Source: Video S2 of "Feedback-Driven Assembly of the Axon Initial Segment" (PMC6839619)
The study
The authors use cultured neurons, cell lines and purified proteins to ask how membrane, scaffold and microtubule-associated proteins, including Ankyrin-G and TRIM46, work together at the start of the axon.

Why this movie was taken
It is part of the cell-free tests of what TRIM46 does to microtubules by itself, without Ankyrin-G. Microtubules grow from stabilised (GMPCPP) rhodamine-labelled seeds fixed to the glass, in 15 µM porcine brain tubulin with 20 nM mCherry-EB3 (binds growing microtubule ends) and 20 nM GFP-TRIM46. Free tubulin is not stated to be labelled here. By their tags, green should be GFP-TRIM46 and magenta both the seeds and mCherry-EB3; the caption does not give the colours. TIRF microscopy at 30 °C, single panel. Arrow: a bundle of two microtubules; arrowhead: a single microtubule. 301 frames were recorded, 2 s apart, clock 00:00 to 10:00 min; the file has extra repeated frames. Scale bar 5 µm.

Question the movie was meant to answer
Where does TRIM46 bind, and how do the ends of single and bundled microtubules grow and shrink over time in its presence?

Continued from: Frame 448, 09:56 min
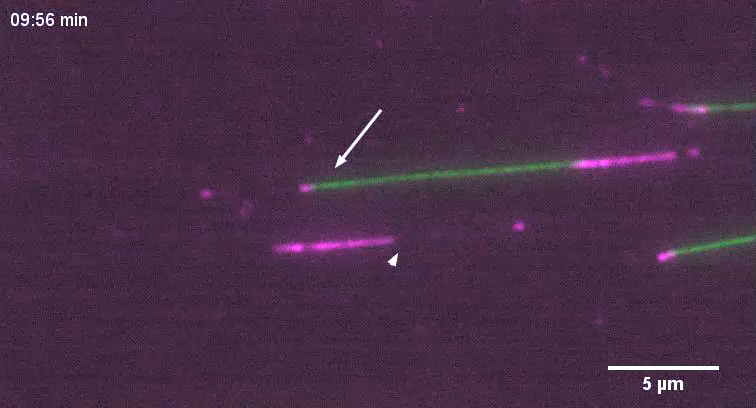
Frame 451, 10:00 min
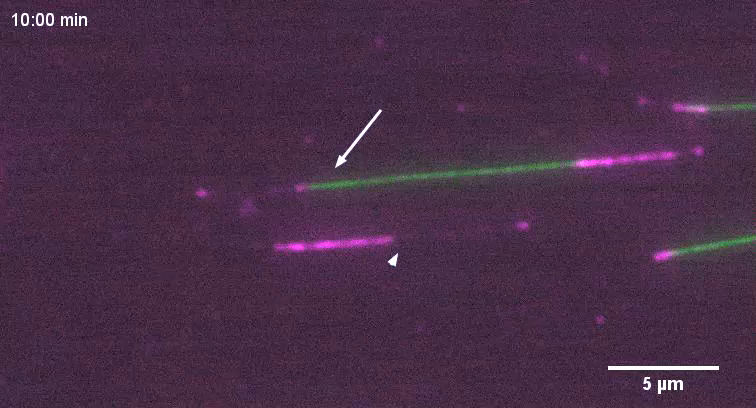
In the final four seconds, both bundles continue to recover from TRIM46-coated lattice. The arrowed bundle's newly rescued end, though its EB3 cap is dimmer, edges about 0.2 µm beyond the stationary TRIM46 border, and its partner advances by a similar amount about 4.5 µm ahead. These steps suggest growth near 3 µm/min, but so short an interval gives only a rough rate. The lower-right EB3 signal also moves outward and lengthens, which would fit two rescued ends beginning to separate, or one longer cap.

The arrowhead's single microtubule grows at a comparable rate to about 5.8 µm beyond its seed, still without detectable TRIM46, so the movie ends without evidence that bundling speeds growth.

Over ten minutes, TRIM46 alone prefers paired lattice, stays off growing tips, and forms dense zones where shrinkage repeatedly stops and EB3 caps return. The single microtubule mostly collapses to its seed. TRIM46 probably stabilizes lattice and favours rescue, but with so few microtubules, bundling itself could contribute.

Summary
Microtubules switch between growth, with EB3 on a GTP-rich cap, and rapid shrinkage once the cap is lost. TRIM46 adds a stable zone to this cycle in bundles. It coats paired lattice next to the seed, stays off growing tips, and is undetectable on clearly single extensions. The arrowed bundle's two plus ends grew from 00:00, collapsed separately (01:00–01:18) and were both rescued, one in weakly coated lattice and the other near the dense TRIM46 border (01:40). Rescue recurred at or near that border around 02:42, 03:14 and 03:44–03:54. TRIM46 thickened over the paired extension until 05:44, and later rescues occurred farther out (05:28 in sparse coat; 06:00 and 08:10–08:38 at the coat's edge) or inside the coat (09:28–09:48). The border ended about 2.7 µm beyond its starting place. The lower-right bundle behaved similarly. The arrowhead's single plus end collapsed to its seed repeatedly (for example 03:24, 05:20, 07:26, 08:10), then made its longest growth, about 5.8 µm, by 10:00.

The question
Partly answered. Binding is clear: TRIM46 prefers bundled lattice, is undetectable on the single microtubule and does not track EB3-marked ends (00:00, 06:22, 10:00). Plus ends grow at roughly 3–4 µm/min in bundles and, when growing steadily, at about 2.7–3.7 µm/min alone, so no speed advantage is evident. Bundled ends still undergo catastrophe, and can shrink about 12 µm in under 30 s (08:54–09:18), but shrinkage usually stops at or just inside the TRIM46 coat, with EB3 returning there (02:38–02:52, 06:00, 08:38, 09:28). The single plus end showed no clear rescue before its seed. With few microtubules and no TRIM46-free bundle, the movie cannot separate TRIM46's effect from bundling, or slower shrinkage from more frequent rescue. In plant MAP65 bundles, crosslinks shorten depolymerization and raise rescue without changing growth rates, whereas MAP65 on single microtubules does little [PMC3578873]; TRIM46 may act similarly.

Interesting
First, the coat may act as a ratchet: TRIM46 loads onto surviving paired lattice over about a minute, and rescue then occurs farther out (05:44–06:22, 08:02–08:38). The outward shift is clear, causation uncertain. Varying TRIM46 concentration and relating local intensity to rescue position, with labelled tubulin, would test it.

Second, weak TRIM46 vanishes from the surviving microtubule within seconds of its partner shrinking (01:36, 07:24–07:30, 09:14), although it loads slowly. Yet the dense coat did not fade where EB3 emerged from inside it (02:50, 09:28), as if an end had shrunk beneath it. Dense TRIM46 may hold itself in place cooperatively, or a further microtubule may be hidden there. I am fairly confident of the loss, less so of the mechanism. Single-molecule dwell times on single and paired lattice, at low and high density, would distinguish these.

Third, the arrowed coat begins near the seed's plus end, leaving most of the seed bare. That seed may be single, or TRIM46 may disfavour GMPCPP lattice, though it overlaps the upper-right seed. This is quite uncertain. Comparing binding to single and bundled GMPCPP and GDP microtubules would test it.

